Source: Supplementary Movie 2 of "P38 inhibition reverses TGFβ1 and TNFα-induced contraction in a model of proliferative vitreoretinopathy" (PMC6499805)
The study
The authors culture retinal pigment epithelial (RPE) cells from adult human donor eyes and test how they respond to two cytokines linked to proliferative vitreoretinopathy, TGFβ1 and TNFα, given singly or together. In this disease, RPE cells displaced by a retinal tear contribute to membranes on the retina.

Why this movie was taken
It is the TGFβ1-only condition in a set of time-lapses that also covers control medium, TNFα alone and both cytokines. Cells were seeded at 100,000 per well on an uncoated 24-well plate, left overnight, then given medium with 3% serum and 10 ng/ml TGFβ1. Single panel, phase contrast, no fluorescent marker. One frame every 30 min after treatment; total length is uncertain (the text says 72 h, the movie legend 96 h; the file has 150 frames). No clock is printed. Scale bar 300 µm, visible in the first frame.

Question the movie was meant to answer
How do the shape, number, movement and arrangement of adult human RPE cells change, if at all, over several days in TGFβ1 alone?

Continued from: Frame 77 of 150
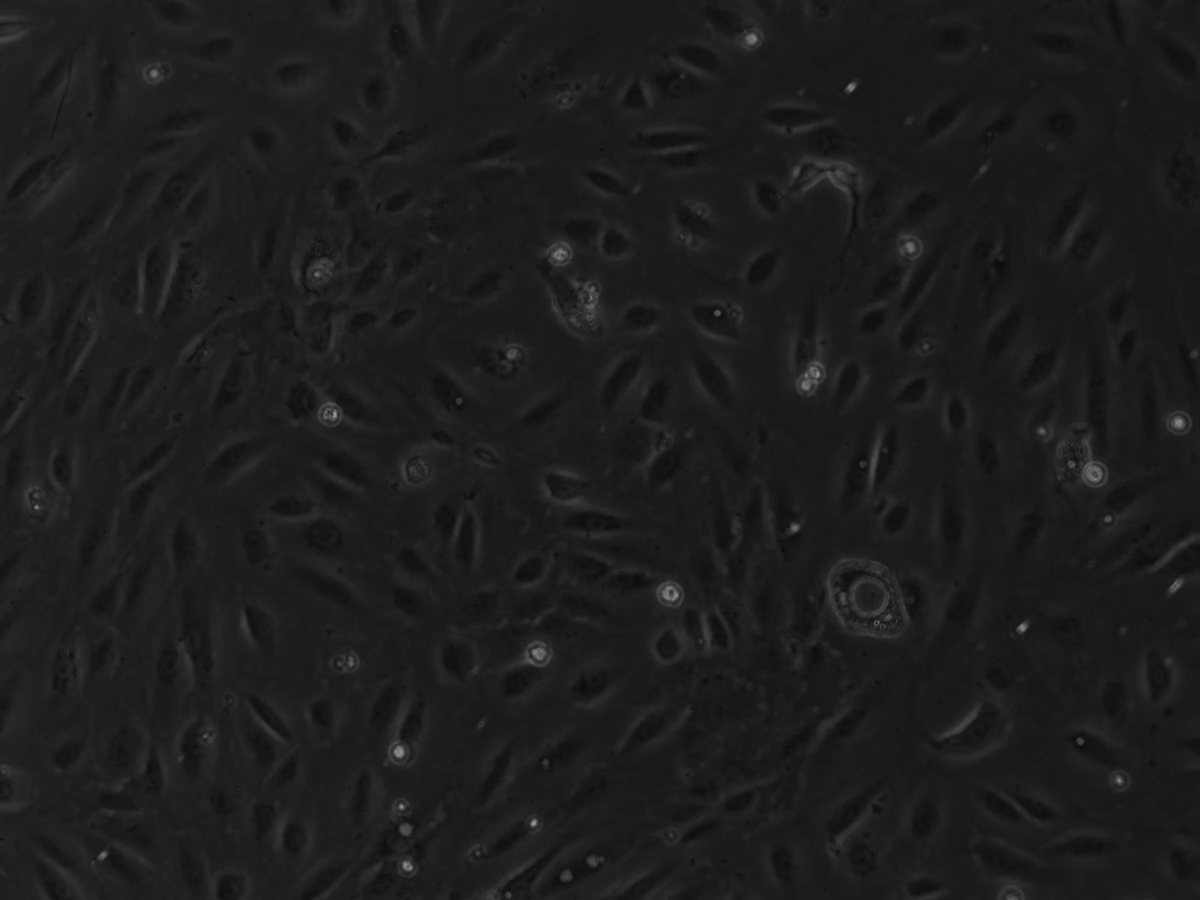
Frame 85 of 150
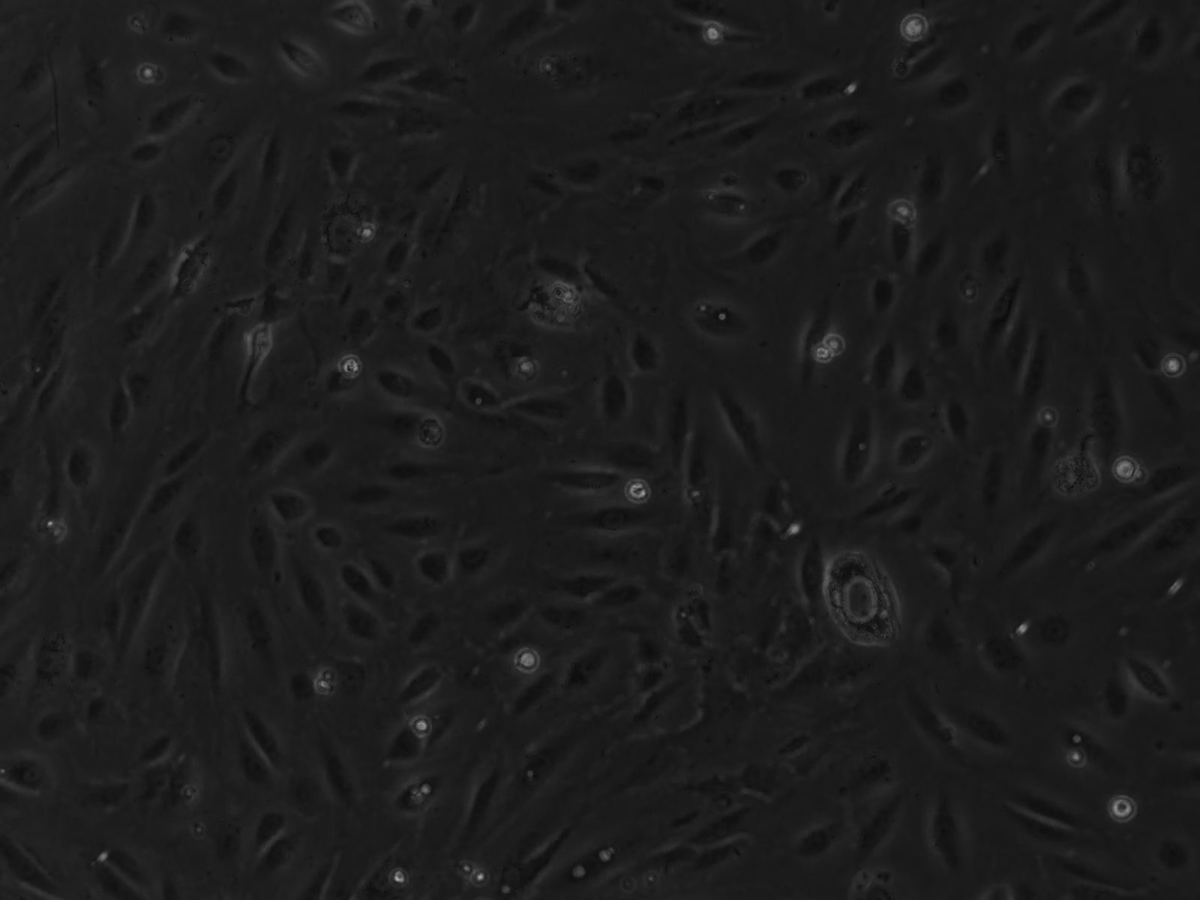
The RPE cells at about 42 hours are still dividing and aligning locally. The crescent-shaped cell below the vacuole-like cell pinches into two bright lobes within 30 minutes and leaves two separate flat cells after another 30, which persist, so it divides while still anchored by processes. The bright arch in the upper group gives way in 30 minutes to small, compact cells where one oval had been, so it too was probably dividing.

Left of centre, a broad, flat cell pulls into a bright form with thin processes, and an hour later two compact ovals lie there. A bright oval just above likewise gives way to two small neighbours. Cytokinesis with incomplete rounding fits both, though crowding leaves parentage unproven. By contrast, an angular cell near the centre rounds over about two hours, then lengthens into a spindle without traceable daughters, so contraction is enough to explain it. Another cell near the former upper island has just contracted, trailing a process.

Nearby spindles now lie more nearly parallel in short streams, and neighbour alignment is about twice that of the first hours. Contact guidance probably helps, but cells in the more crowded control-medium movie remain poorly aligned, so their greater elongation in TGFβ1 may matter too. Ovals remain common, so the change is not uniform.

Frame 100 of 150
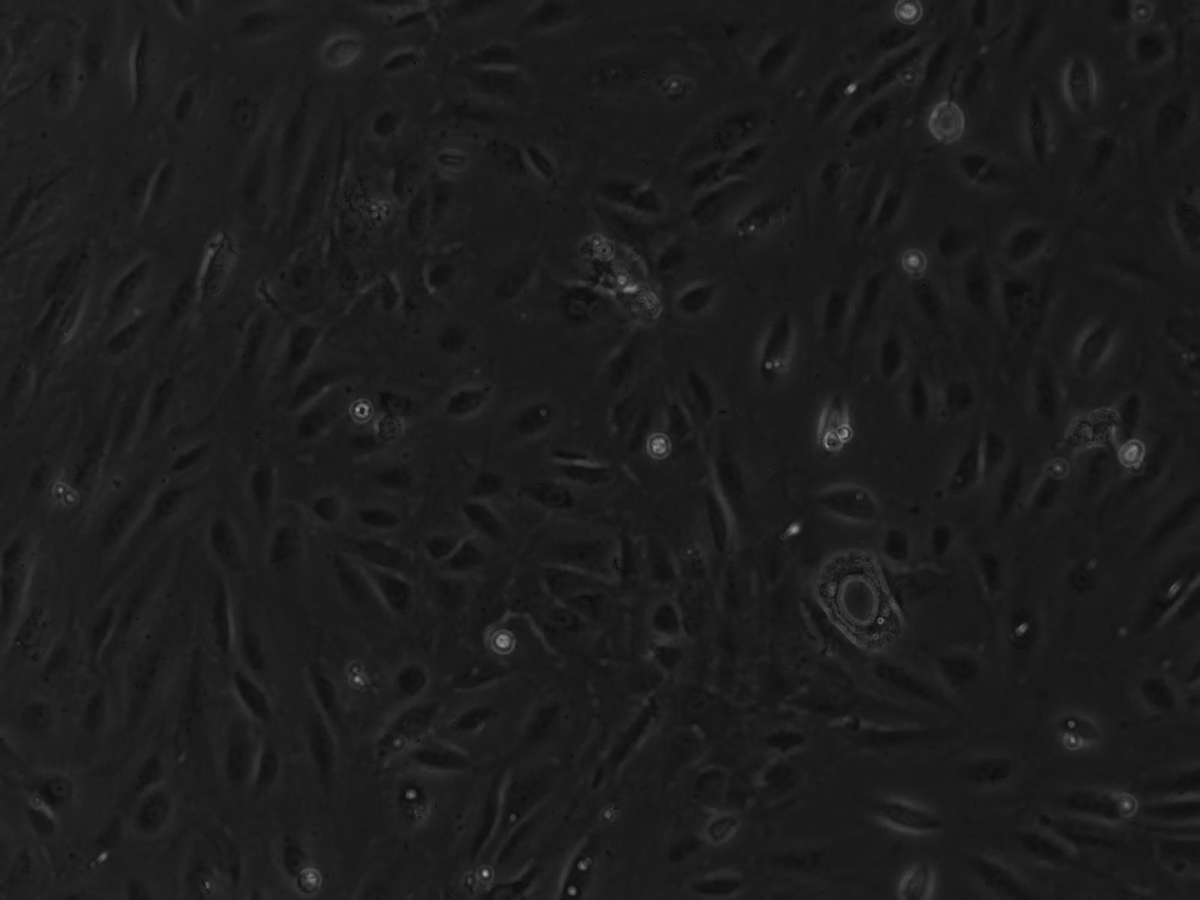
At about 49.5 hours, the RPE cells are rearranging within a nearly filled field, and local alignment is holding at the level it had reached rather than strengthening further. Around the former islands, many cells form long, roughly parallel spindle streams, while ovals and variably oriented cells remain common elsewhere. The number of flat cells has also stopped rising clearly, as expected if space now limits growth. Contact guidance probably maintains the streams; TGFβ1 could add contractility or matrix, neither of which is visible here.

Individual cells still repolarise. An oval right of centre turns through about a quarter circle, briefly broadens, then narrows into an upright spindle; the cell above the vacuole-like cell shortens and lengthens crosswise. Neither visibly divides. The vacuole-like cell draws into a point, then blunts again, and the rounded doublet stays unspread while carried with an attached neighbour.

The contracted cell near the former upper island soon flattens. A newly rounded cell in the opposite upper group could be entering mitosis or detaching. Thin, ragged lamellae persist beside the vacuole-like cell, suggesting continued edge remodelling or overlap.

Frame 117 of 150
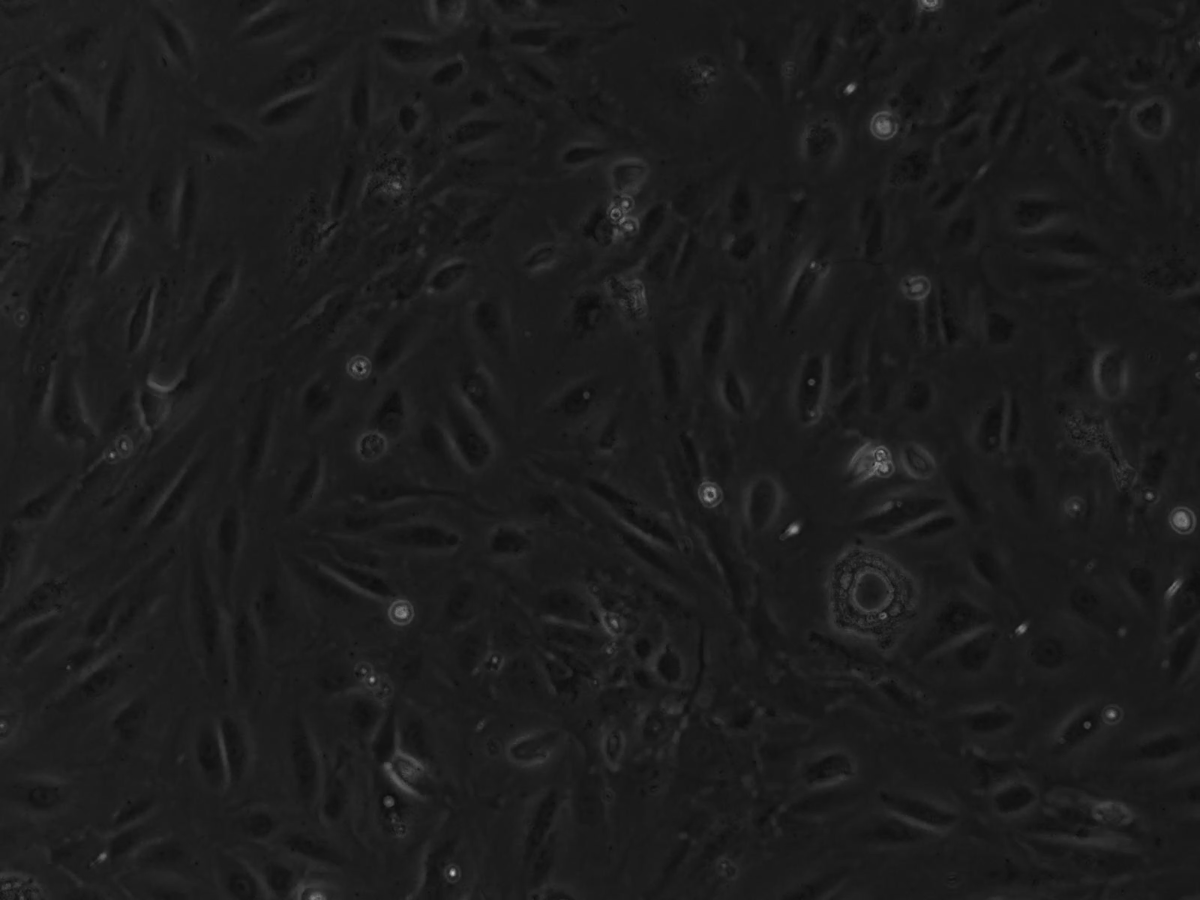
At about 58 hours, the RPE cells are both dividing and dying in a nearly full field. The cell just above the vacuole-like cell rounds gradually over several hours, then gives way within about 60 to 90 minutes to two flat, parallel spindles, strongly supporting mitosis. Rounding is not always mitotic: an oval toward the far edge briefly rounds, then lengthens and shortens again without visible daughters. The newly rounded cell noted last time is gone within 30 minutes, leaving flat cells at its site; that tempo favours mitosis or respreading over detachment.

In the ragged patch below centre, one cell rounds and is replaced by flat cells within 30 minutes. A bright, compact body then forms at the same place, persists for about two hours and breaks into a cluster of beads and granules, as expected of apoptosis.

The vacuole-like cell loses its taper and becomes a rounded polygon, probably as tension on its margin evens out. The doublet stays unspread while its attached neighbour contracts into a fan. Nearby, granular material is drawn into a thin strand, probably remains pulled by moving cells.

Streams persist, and spindles near the centre lengthen and fan out, yet ovals remain common. Local alignment continues, without a uniform transition under TGFβ1 alone.

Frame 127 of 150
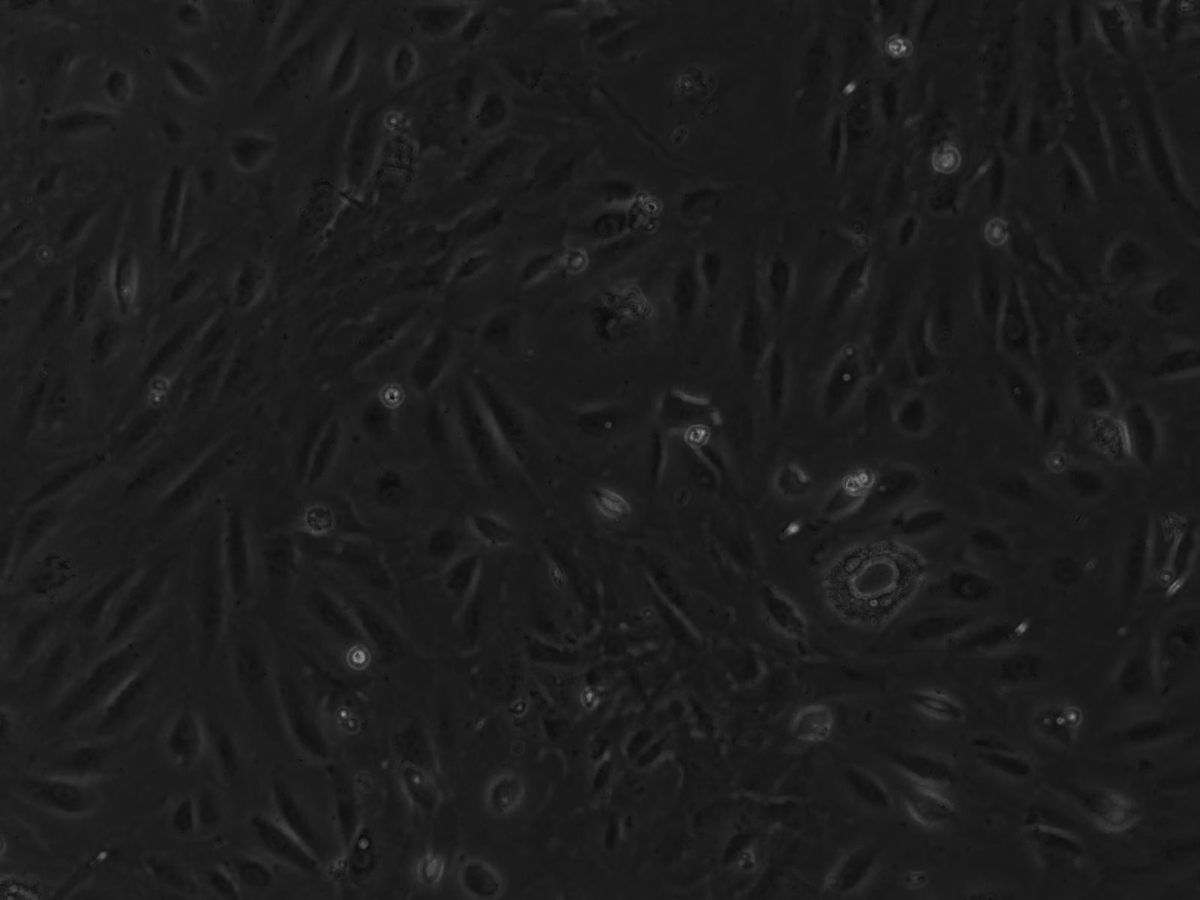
At about 63 hours, the RPE cells are extending local alignment into the upper group opposite the former islands. Several crosswise cells and ovals there give way to longer, nearly upright spindles, while the streams around the islands persist. Crowding and contact guidance probably steer this, though TGFβ1-dependent contractility or matrix could contribute; ovals elsewhere still argue against a uniform transition.

Contraction remains reversible. The fan-shaped cell beside the doublet relaxes into a spindle within about an hour, still carrying the unspread doublet. In the upper group, another cell thickens into an angular form, then narrows without clear daughters. A new arched contraction appears near the centre.

Below the vacuole-like cell, two cells round over roughly one to two hours. One then yields a flatter, ragged form and the other begins losing its bulk. Mitosis is possible, but daughters cannot be traced. The vacuole-like cell becomes lopsided and oval, and the granular strand compacts beside a moving cell, probably as neighbours pull on both.

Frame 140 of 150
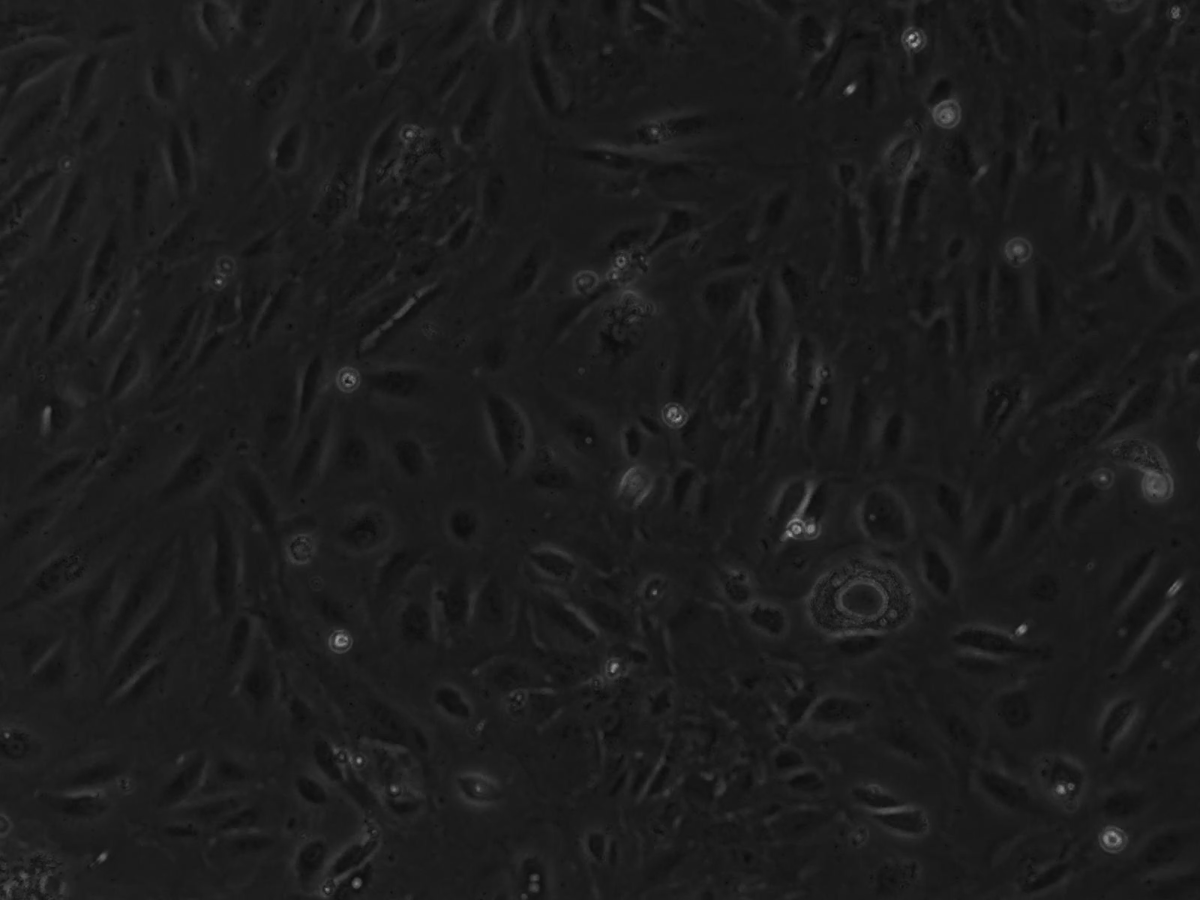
At about 69.5 hours, the RPE cells are still dividing within the crowded streams, and at least one pair of daughters takes up the local orientation. Beside the former upper island, a cell rounds for about an hour and then becomes two flat, touching cells. They lengthen over the next few hours into parallel spindles with a long seam between them, which strongly supports mitosis followed by contact guidance.

By contrast, an oval near the centre stays rounded for roughly five hours and only now begins to flatten, with no daughters visible. Delayed mitosis or prolonged de-adhesion could explain this. Below the vacuole-like cell, another cell rounds and two cells later lie at its site, though parentage is untraced.

The arched contraction relaxes within an hour. The central fan of long spindles gives way mostly to shorter ovals, while long crosswise spindles form above it. Alignment thus remains patchy and reversible. Division continues, so there is no lasting, population-wide growth arrest under TGFβ1 alone, yet flat cells are no more numerous than at about 50 hours; division is now probably slow or balanced by loss.

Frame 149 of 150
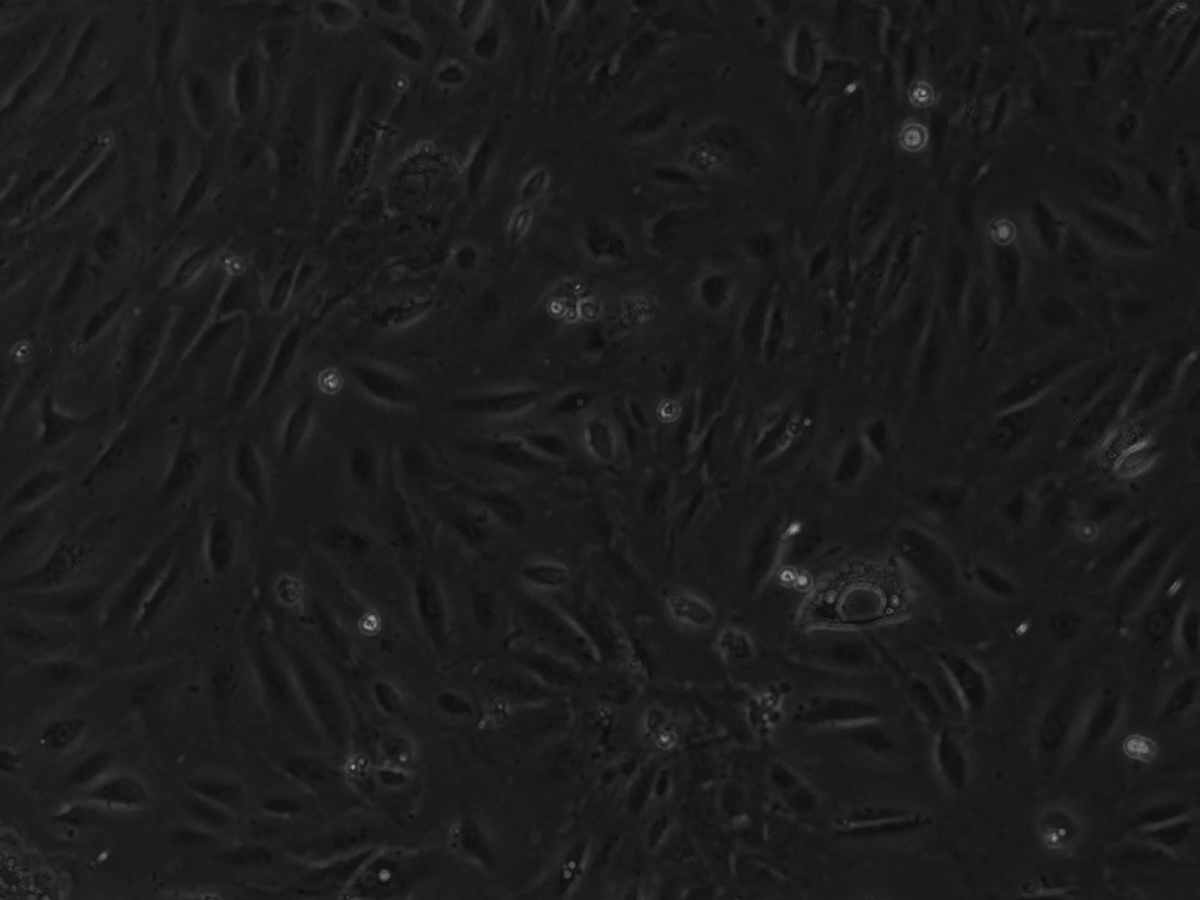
At about 74 hours, the RPE cells are still dividing, contracting and apparently dying within the same crowded layer. At the former upper-middle spindle cluster, a cell rounds for about two to three hours, then gives way to two small ovals lying end to end, strongly supporting late cytokinesis. Below the vacuole-like cell, another contracts into a bright, folded body and within two hours becomes a beaded cluster. That favours apoptotic fragmentation, though blebbing during division is possible.

The vacuole-like cell flattens along one side into a straight, taut edge with pointed corners, probably because adhesions now anchor its ends. The long-rounded central oval flattens without traceable daughters.

Crosswise spindles near the top shorten, while new ones form near the centre and others radiate around the rough central patch. Local alignment therefore keeps changing. TGFβ1 alone leaves a motile layer of mixed ovals and spindles, without a uniform transition or gathering into large masses. The control-medium layer is denser, less elongated and much less aligned, so the streams probably owe something to TGFβ1, as far as one field per condition can show.

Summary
Adult human RPE cells freed from their epithelial sheet attach, crawl, divide and remodel their adhesions until neighbours limit them. At the start of TGFβ1 treatment (frame 1), they form loose islands of ovals and polygons with some spindles and wide bare gaps. Over the first 6 hours they mainly spread and contract reversibly, and some rounded bodies attach late. By about 8.5 hours attached cells pinch into two-lobed forms, and likely divisions recur to the end, many without full rounding. By then elongated cells have risen from about a third to about half of the attached population, a share that lasts although single cells lengthen and shorten. By 23 hours the islands have loosened and gaps are filling. Short parallel streams strengthen until about 42 hours, then shift without strengthening further. Flat cells roughly double by about 42 to 50 hours and then level off. Some rounded bodies never spread and a few cells probably die. Contact guidance probably helps the streams. SMAD-driven contractility or matrix production could contribute, but neither was measured.

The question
Partly answered. In TGFβ1 alone, the cells increase from sparse islands to a nearly full layer (frames 1, 47, 85) by likely division (frames 18, 26, 54, 69, 78, 112) and migration, with little net gain later. They stay motile. Shape shifts early and modestly toward spindles (median aspect ratio about 2.1 to 2.45 by frames 18–26), ovals remain, and neighbour alignment about doubles by frame 85. The control-medium cells start denser, also roughly double, and keep an aspect ratio near 2.1 with low alignment. TGFβ1 is therefore probably associated with the elongation and streams, and crowding alone does not explain them. The TNFα-only field also aligns, so streaming is not specific to TGFβ1. The TGFβ1 cells remain a spread layer without large masses. These are single fields with different starting densities, so a modest effect on division rate cannot be excluded, and phase contrast cannot show molecular mesenchymal transition.

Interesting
A heavily pigmented, rounded cell right of centre (frames 1–24) spreads at about 13–17 hours into a tapered cell with a large round inclusion that lasts to the end (frames 30–149). Continuous frames support it being the same cell; the inclusion may be a giant vacuole or an engulfed cell. Membrane, nuclear and lysosomal dyes would separate these.

Cells radiate around a rough patch below centre by frame 149, where ragged, thin lamellae lay earlier (frame 85) and a cell probably died (frames 109–114). This could be an orientation defect in an aligned layer, or local matrix or dying cells guiding neighbours. In other spindle-cell cultures, such defects can show altered apoptosis [PMC12247727]. Confidence is low to moderate. Orientation maps with fibronectin, collagen and caspase staining, and patterned matrix, could separate these.

Several cells divide without full rounding: a star or crescent pulls into a dumbbell and leaves two flat cells within an hour (frames 25–27, 68–70, 77–79). Strong adhesion may resist mitotic rounding. Confidence is moderate to high for division, low for a TGFβ1 role. Live histone and actin reporters, with and without a TGFβ-receptor inhibitor, would test it.

